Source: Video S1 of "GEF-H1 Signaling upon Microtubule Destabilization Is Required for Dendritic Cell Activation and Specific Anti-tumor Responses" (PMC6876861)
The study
The authors treat mouse dendritic cells with chemotherapy drugs that act on microtubules and study the part played by GEF-H1, a guanine nucleotide exchange factor known to associate with microtubules. For live imaging of GEF-H1 they use COS-7 fibroblasts, not dendritic cells.

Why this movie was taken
It goes with the live-imaging figure on where GEF-H1 is in the cell during drug treatment. COS-7 cells were transfected with a plasmid for GFP-tagged human GEF-H1 (green; the only marker) and imaged 20 h later on a confocal microscope, starting immediately after the drug was added. The drug is most likely ansamitocin-P3 (1 µM), which binds tubulin; the file's caption does not name it, and taxane (1 µM) was imaged in the same experiment. Single panel, 18 frames. The frame interval, total duration and scale are not stated for the movie, and no clock or scale bar is seen in the first and last frames.

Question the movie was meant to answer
Does the distribution of GEF-H1-GFP in the cell change after the drug is added, and if so, where and when?

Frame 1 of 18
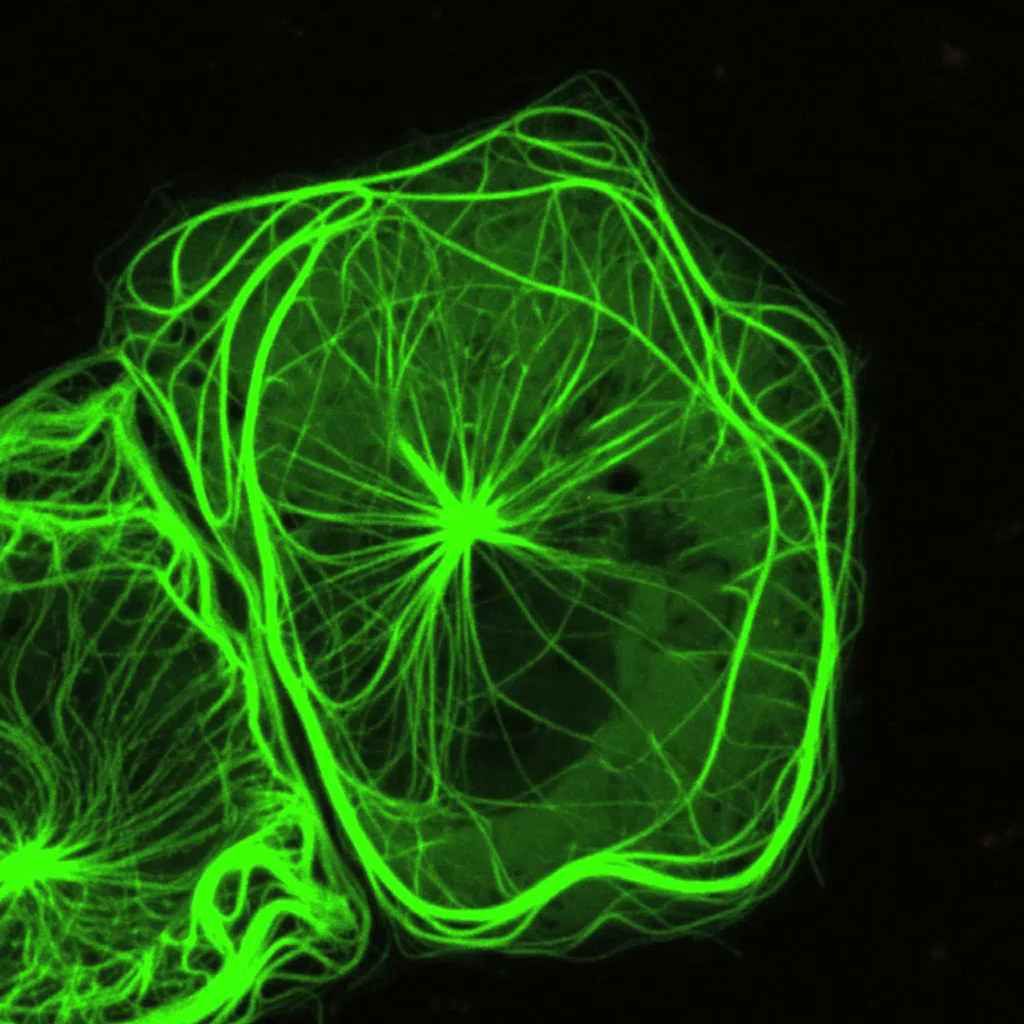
GEF-H1 is being stored on microtubules in these COS-7 cells, so the reporter draws out the microtubule network itself. Other work shows that microtubule-bound GEF-H1 is held largely inactive; once released, it can load RhoA with GTP and promote actomyosin contraction (PMC11519374). The experiment asks whether a tubulin-binding drug frees it. Ansamitocin-P3, the likely drug, depolymerises microtubules (PMC3790769) and should shrink the polymer that holds GEF-H1. A taxane would stabilise that polymer, but in other cells taxanes also strip GEF-H1 from intact microtubules (PMC13751295), so a weaker GEF-H1 signal alone would not separate the two drugs.

At the start of drug exposure, the network is still intact. In the main cell, GEF-H1-GFP decorates a dense aster of filaments radiating from one focus, almost certainly the centrosome, beside a darker, rounded area that is probably the nucleus, crossed by a few filaments. Thick bundles curve around the cell margin, with finer filaments beyond them. The neighbour has a similar aster and heavier, coiled bundles. Such cabling probably reflects overexpressed GEF-H1 crosslinking or stabilising microtubules, so these bundles may resist the drug longer than single filaments. A dim, diffuse cytoplasmic haze indicates an unbound pool already present, the baseline against which release must be judged. The thickest bundles and the centrosome are saturated, so early losses there could go unseen.

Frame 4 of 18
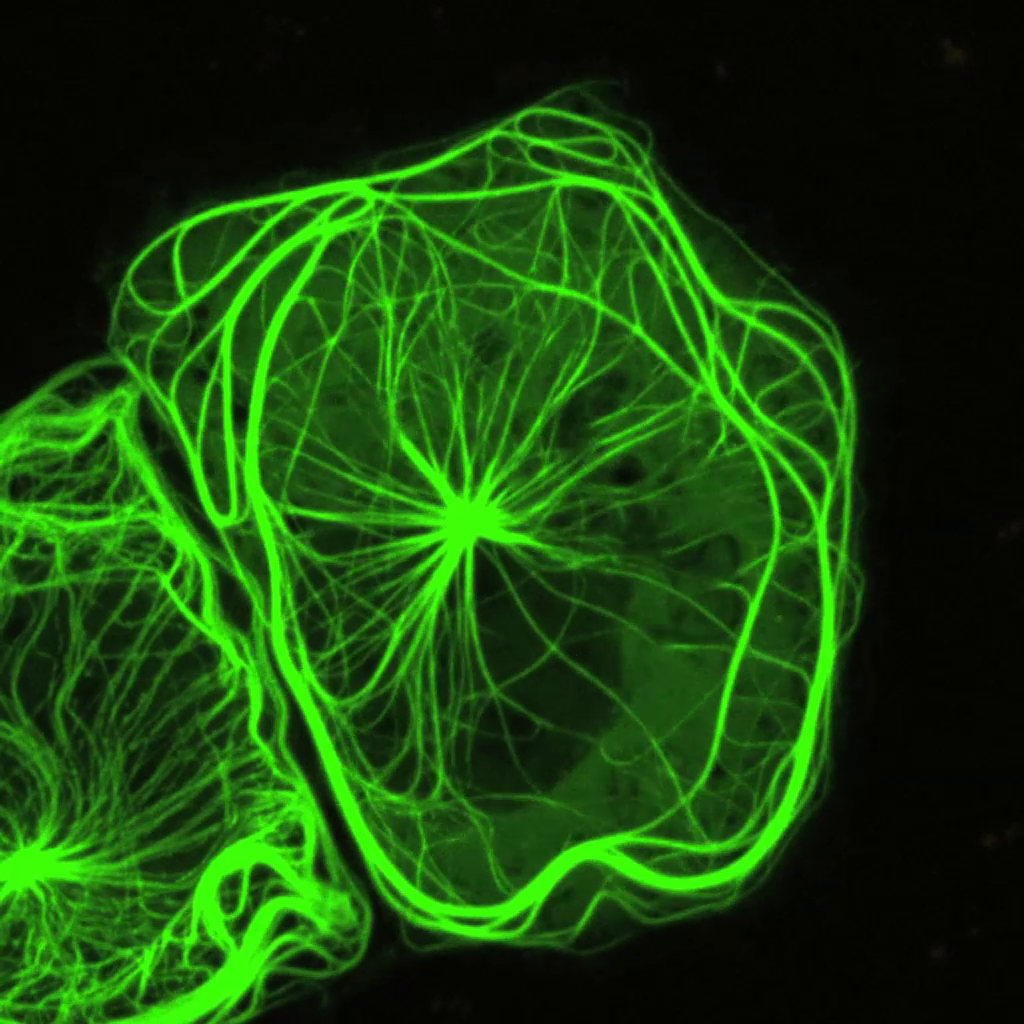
The main COS-7 cell is losing its most exposed microtubules first, while the polymer that stores most of its GEF-H1 stays in place. Fine GEF-H1-decorated filaments that reached beyond the marginal bundles shorten or disappear, most clearly along the outer and lower edges and mostly by frame 3. The aster, the filaments crossing the nucleus and the thick bundles persist. This pattern fits a block on tubulin addition, since free plus ends at the periphery would shrink without regrowing, and it supports the idea that bundled microtubules are more resistant. The thin cell edge also draws in over the same frames, so retraction may have removed some of them.

The marginal cable near the lower edge is pushed inward, and the shallow notch there becomes nearly twice as deep. In the neighbour, the cables along the boundary between the two cells begin to bend as well. Microtubule cables that buckle without shortening imply that something is compressing them; early contraction, perhaps driven by RhoA, is a good candidate, but RhoA is not reported here. The cytoplasmic haze stays level, so any GEF-H1 release is still too small or too diluted to detect. The rest of the neighbour's network is largely unchanged.

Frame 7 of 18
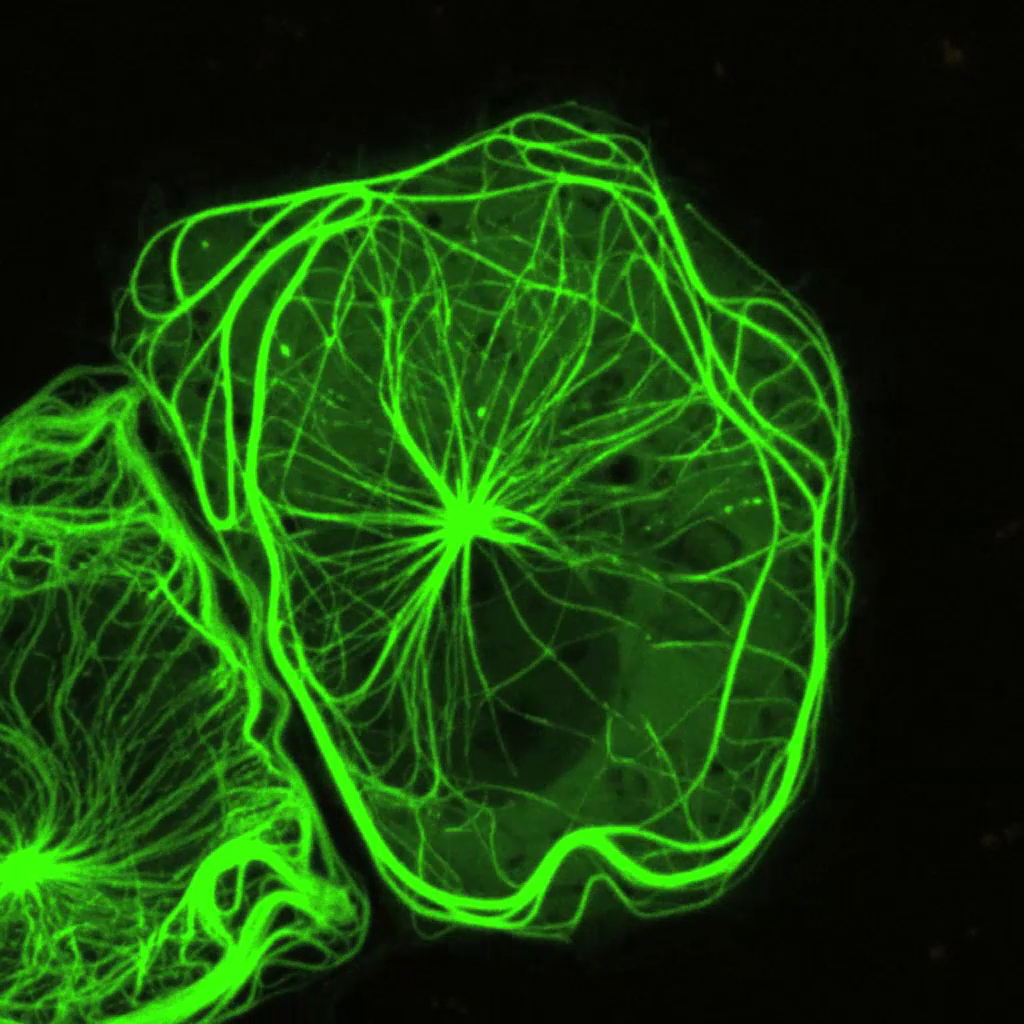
The drug's effect has moved inward: the main cell is now losing interior microtubules, so GEF-H1 is losing storage sites deep in the cytoplasm too. The long filament crossing the nucleus comes apart past the nuclear edge, leaving a separate piece toward the margin, and many other single filaments look beaded or interrupted. A long bundle arching across the cytoplasm above the aster has also thinned, and the marginal cable on the cell's free side has lost roughly 15% of its signal, so bundling slows the loss without fully preventing it. Gaps in mid-filament suggest breakage or severing, probably followed by shrinkage from new ends that cannot regrow, although GEF-H1 could also be detaching locally from intact polymer.

Bright GEF-H1 puncta appear late in the interval, near the marginal bundles and above the aster. They may be short microtubule remnants or clusters of released GEF-H1. The cytoplasmic pool has not risen, but the haze over the main cell's nucleus is creeping up while the neighbour's is not, which could mean slow nuclear entry or more light from a thickening cell. The lower notch deepens further, and the free margin begins to draw in, consistent with growing contraction but not proof of RhoA activation. The neighbour's network remains largely intact, although its boundary cables bend more.

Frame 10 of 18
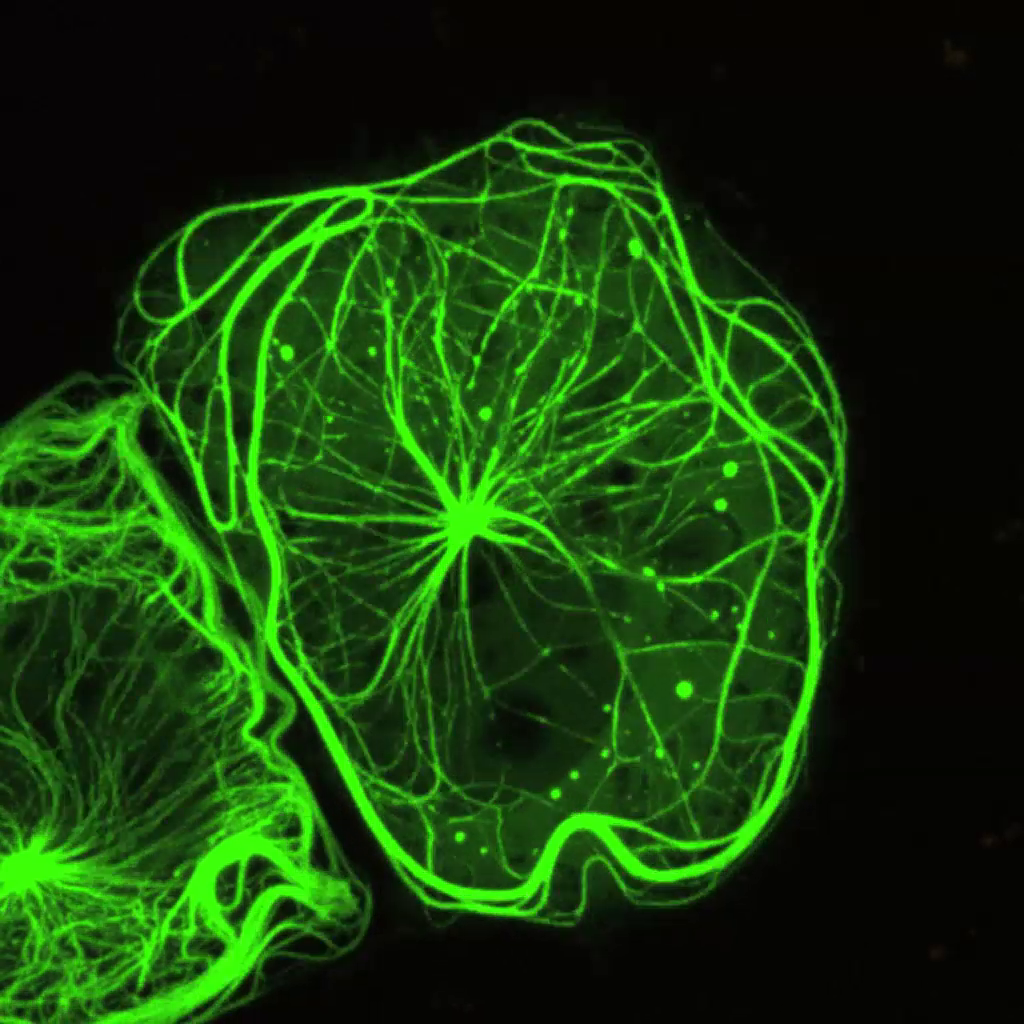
GEF-H1 is now collecting into compact, round bodies as the main cell's single microtubules keep breaking up. A row of small puncta on the nuclear side of the right marginal bundles resolves into two rounder spots that then swell, while a tiny spot beside the nucleus becomes the largest body, nearly doubling its diameter between frames 8 and 10. Round spots more than double in number, around the nucleus and above the aster, some beading along filaments. Rounding, growth and apparent merging suggest condensate-like assemblies of released GEF-H1, rather than leftover microtubule pieces. Aggregates or vesicle-bound protein remain possible. Because the cytoplasmic haze is no brighter, freed GEF-H1 may be entering these bodies; the haze over the nucleus keeps rising, which leaves nuclear entry open too.

The filament that broke past the nuclear edge is now an isolated dash over the nucleus. The piece it left behind is joined instead by a different, thicker strand arching from the centrosome, so surviving filaments are probably being rearranged. The aster and marginal cables persist, but the cables have lost about a fifth to a quarter of their signal since frame 7, more than the haze has dimmed.

The lower notch deepens by about a quarter, the free margin moves inward, and the neighbour's boundary cables are thrown into tight waves, all consistent with continuing contraction. The neighbour shows no comparable bodies.

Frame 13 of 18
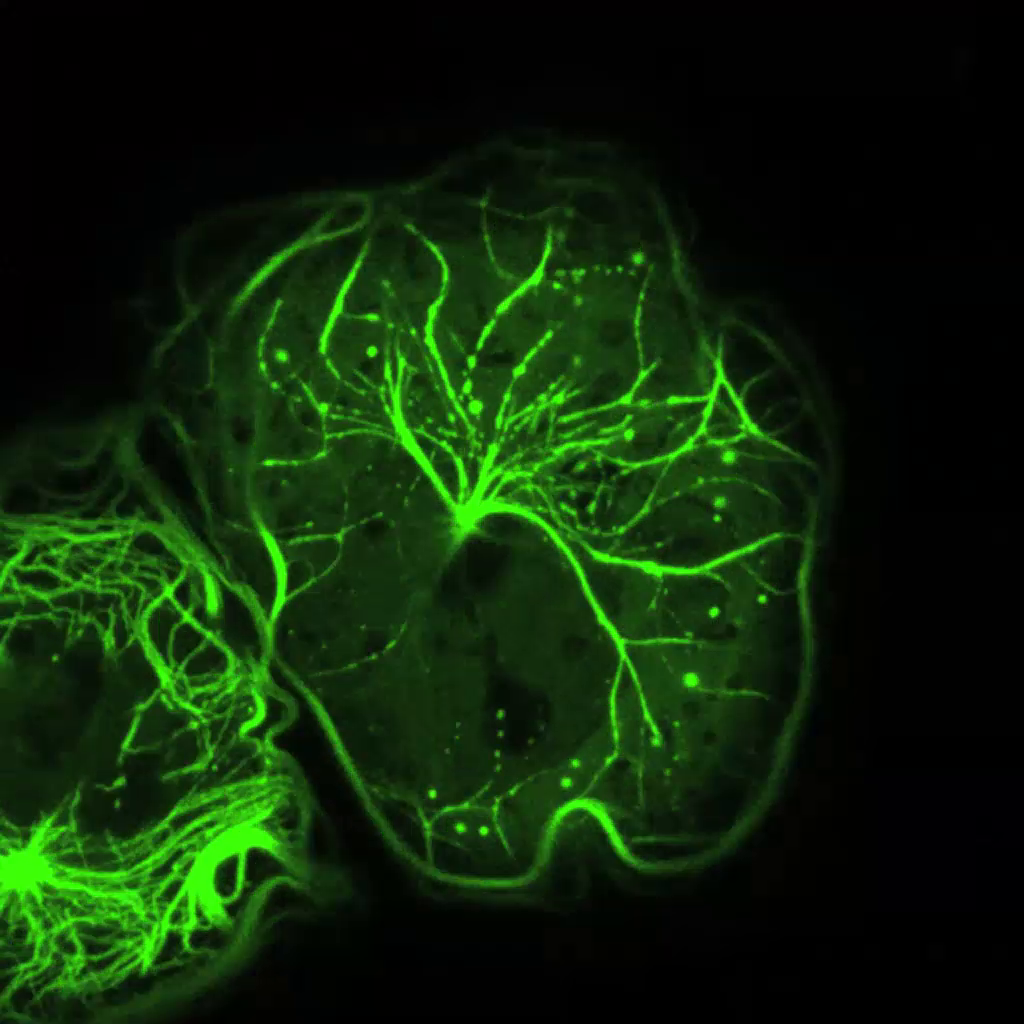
The main cell's surviving GEF-H1 is breaking into beads along its tracks, but much of the apparent network loss here is a change of focal height. The marginal cables and lower aster filaments blur as they dim, in steps and then abruptly at the end, while higher strands sharpen in both cells; I would not read this as disassembly of the cables. The strand arching from the centrosome past the nucleus lies at this higher level and is now sharp, continuous and branched, one of the most resistant tracks in the cell.

GEF-H1 forms rows of evenly spaced dots near the upper margin and over the nucleus. Above the aster, a thick strand swells into knots and pinches between them, already beginning before the large focal change. That suggests a GEF-H1 coat gathering into droplets, or microtubules reduced to short remnants. The larger round bodies persist, and small ones become more numerous. The cytoplasmic haze stays low, so bulk release into the cytosol remains undemonstrated.

The lower notch deepens further and the marginal cable still edges inward, so contraction probably continues, although the rising focus makes its extent uncertain. Short, kinked segments over the neighbour's nucleus may be filaments only partly within the focal plane, so they are not good evidence of breakup there.

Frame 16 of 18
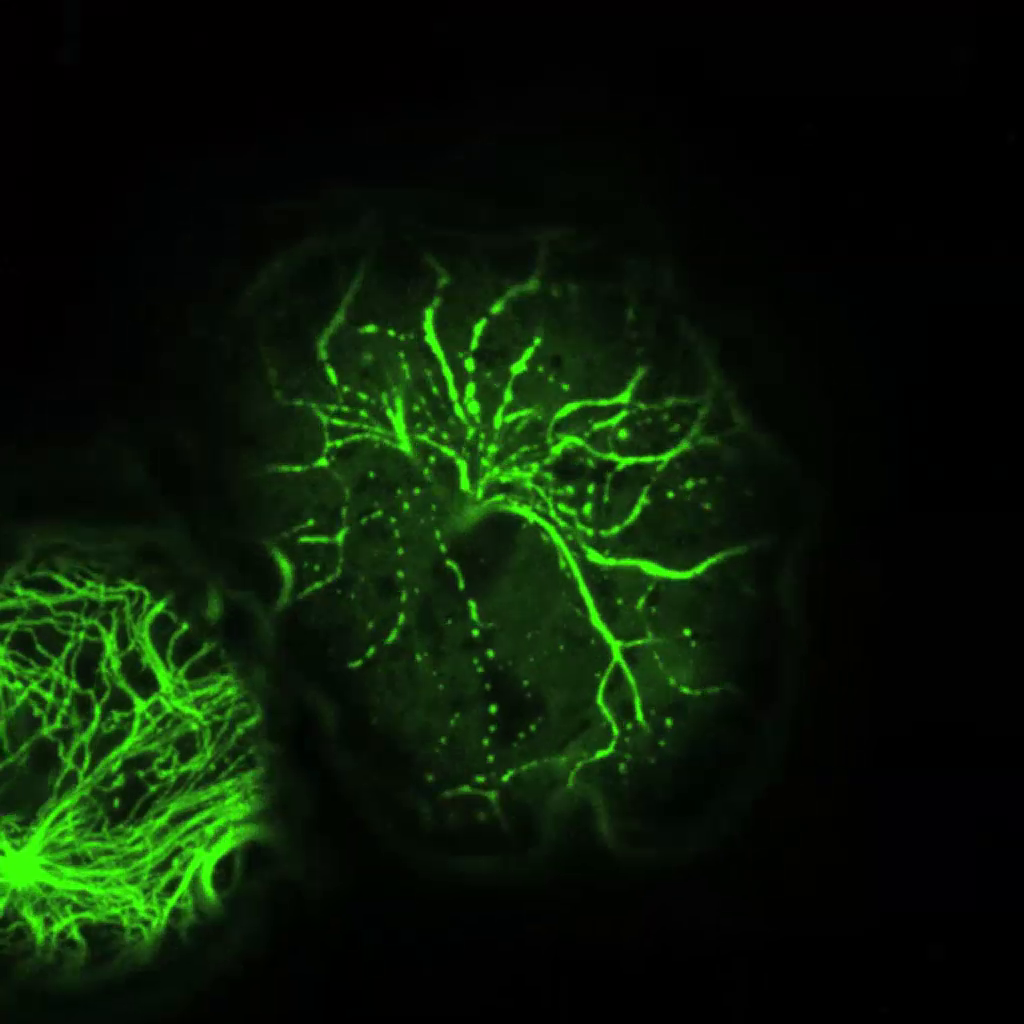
The main cell's upper microtubules now carry GEF-H1 as strings of dots and dashes, while its thickest strands stay continuous. The arc beside the nucleus shows this best: a faint, thin line resolves stepwise into separate dashes, and a second dashed track appears over the nucleus. This is consistent with continuing breakup of single microtubules or with the GEF-H1 coat drawing into droplets, though part of the sharper pattern comes from the rising focus. Dots still lined up along former tracks suggest that much of this GEF-H1 has not dispersed.

The abrupt loss of the marginal cables, lower round bodies and centrosome brightness in the main cell, and of the marginal cables in the neighbour, is a focal jump upward. Most of the shrinkage of the outlines is therefore not contraction, and the dimmer haze cannot be used to judge release. Before the jump, the main cell's margin was still edging inward, so contraction may be continuing underneath.

The neighbour's centrosome stays bright, and a dense, continuous network comes into view over its nucleus, confirming that the kinked segments there were filaments passing through focus. Its brighter GEF-H1 coating may be stabilising those microtubules against the drug.

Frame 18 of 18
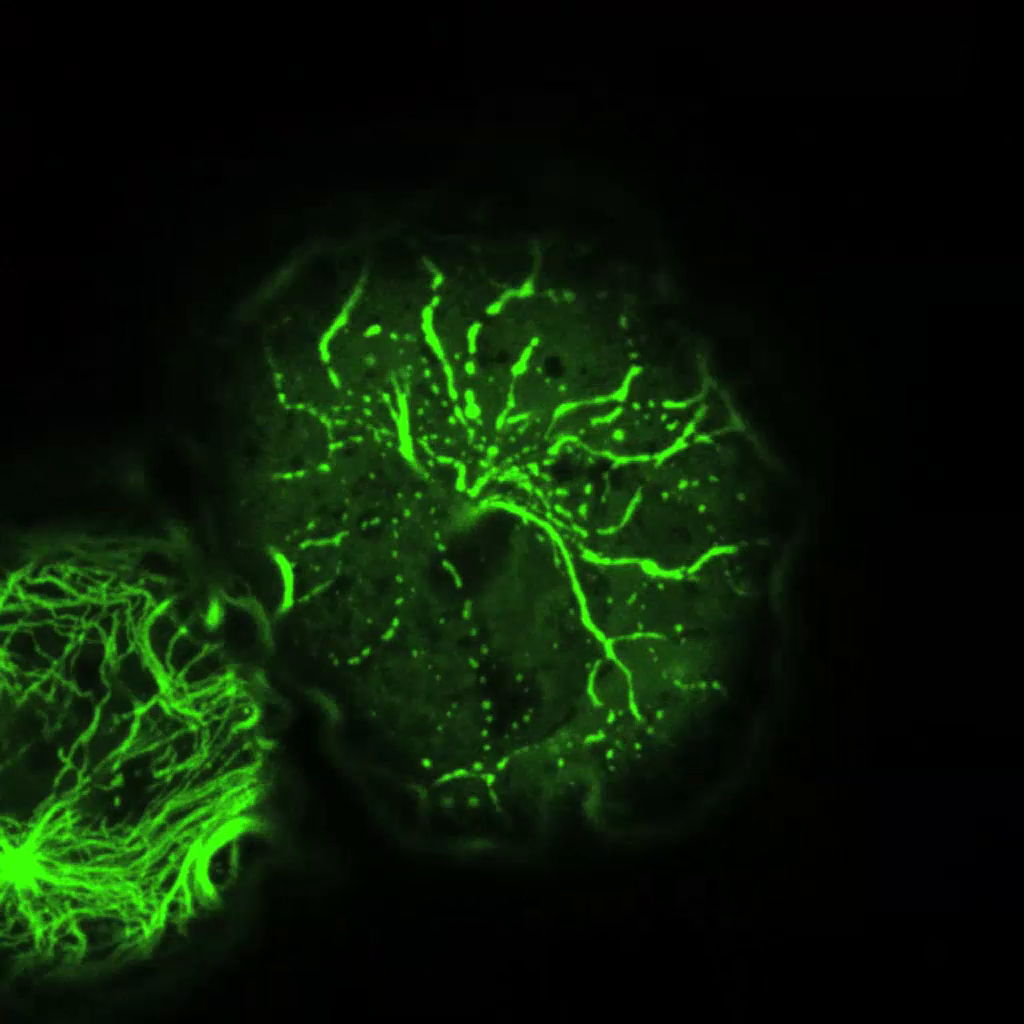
The main cell's breakup has reached its thicker strands, so bundling delays loss of GEF-H1 tracks rather than preventing it. One branch of the large strand running from the centrosome past the nucleus separates from its lower end, leaving a short hook, a detached segment and scattered dots. This begins while the focus is nearly steady, so it is probably real fragmentation. Side filaments toward the neighbour also split into dashes, and a thin filament near the free margin turns into a string of beads. The dotted arc beside the nucleus changes little, so GEF-H1 dots can stay in place once formed.

The haze brightens at the end, but marginal structures in both cells sharpen too, so the focus has probably dropped and release into the cytosol remains unproven. The same shift may explain the neighbour's sparser network over its nucleus; its aster persists.

Overall, the main cell's GEF-H1 goes from continuous microtubule decoration to dots and dashes. That fits a depolymerising drug better than a taxane, which in other cells releases GEF-H1 within about a minute from microtubules that stay intact (PMC13751295), but without a tubulin marker it does not identify the drug. Whether the dots are microtubule remnants or GEF-H1 assemblies is unresolved, and RhoA activation was not measured.

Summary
GEF-H1 binds microtubules, and other work shows that this binding restrains its activation of RhoA (PMC11519374). Losing polymer should therefore free it. Times are frame numbers because the interval is unknown.

In frame 1, GEF-H1-GFP coats an intact centrosomal aster and thick marginal cables, over a dim unbound pool. By frames 4–7, the main cell has lost fine peripheral filaments, and interior filaments are beaded or broken. By frame 10, GEF-H1 has gathered into round bodies, while the aster and cables persist but weaken. A notch in the lower margin becomes two to three times deeper between frames 1 and 10, the free margin draws inward, and the neighbour's boundary cables buckle into waves. This suggests contraction of the cells, possibly driven by RhoA.

After frame 10 the focus rises, abruptly at frames 13 and 16, so the later disappearance of the cables is not evidence of disassembly. In the upper plane, thin tracks are rows of dots and dashes by frame 16, and a thick branch breaks between frames 16 and 17. The neighbour keeps a dense network. This fits a depolymerising drug working on unequally stable microtubules.

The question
Partly answered: GEF-H1 is redistributed along the microtubule network after drug addition, but its release into the cytosol is not shown. Comparing frames 1, 7 and 10, at roughly similar focus, GEF-H1 leaves fine peripheral filaments, then breaks up along interior ones and appears in round bodies. Frames 16 to 18 show further fragmentation in a higher plane. The thick cables hold most of their GEF-H1 through frame 10, but have lost about a quarter to a third of their measured signal on the free side, some of it perhaps to bleaching or focus.

The cytoplasmic haze never rises convincingly. Haze over the main cell's nucleus rises by roughly a third between frames 1 and 10, from nuclear entry or from a change in cell thickness. The focal jump prevents late comparison. Without a microtubule marker, polymer loss cannot be separated from GEF-H1 detachment. There is no untreated control here, the drug is not confirmed, and taxanes can also release GEF-H1 (PMC13751295). RhoA activity was not measured.

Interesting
1. Round GEF-H1 bodies appear and grow between frames 7 and 10. Freed GEF-H1 may form condensates that would keep it out of the cytosol. Confidence is high that they form, low on their nature; overexpression may cause them. Photobleaching recovery, tubulin and vesicle markers, and endogenously tagged GEF-H1 would test this.

2. GEF-H1 forms rows of dots along former tracks (frames 13–18), suggesting breaks along the microtubule, not only shrinkage from its ends. Alternatively, its coat may bead on intact polymer. Confidence is high in the pattern, low in the cause. Two-colour imaging of tubulin and GEF-H1 in full focal stacks, with severing enzymes depleted, would separate these.

3. The thick cables and the neighbour's denser, brighter network outlast the main cell's single filaments. GEF-H1 may stabilise or bundle microtubules. Older acetylated microtubules could also resist the drug, but in other cells GFP-GEF-H1 at low levels is barely detected on those (PMC13751295), so strongly coated cables fit this less easily. Confidence is moderate in the difference, low in the cause, with only two cells. Relating GEF-H1 level to microtubule survival across many cells, with a non-binding mutant and acetylated tubulin staining, would test it.

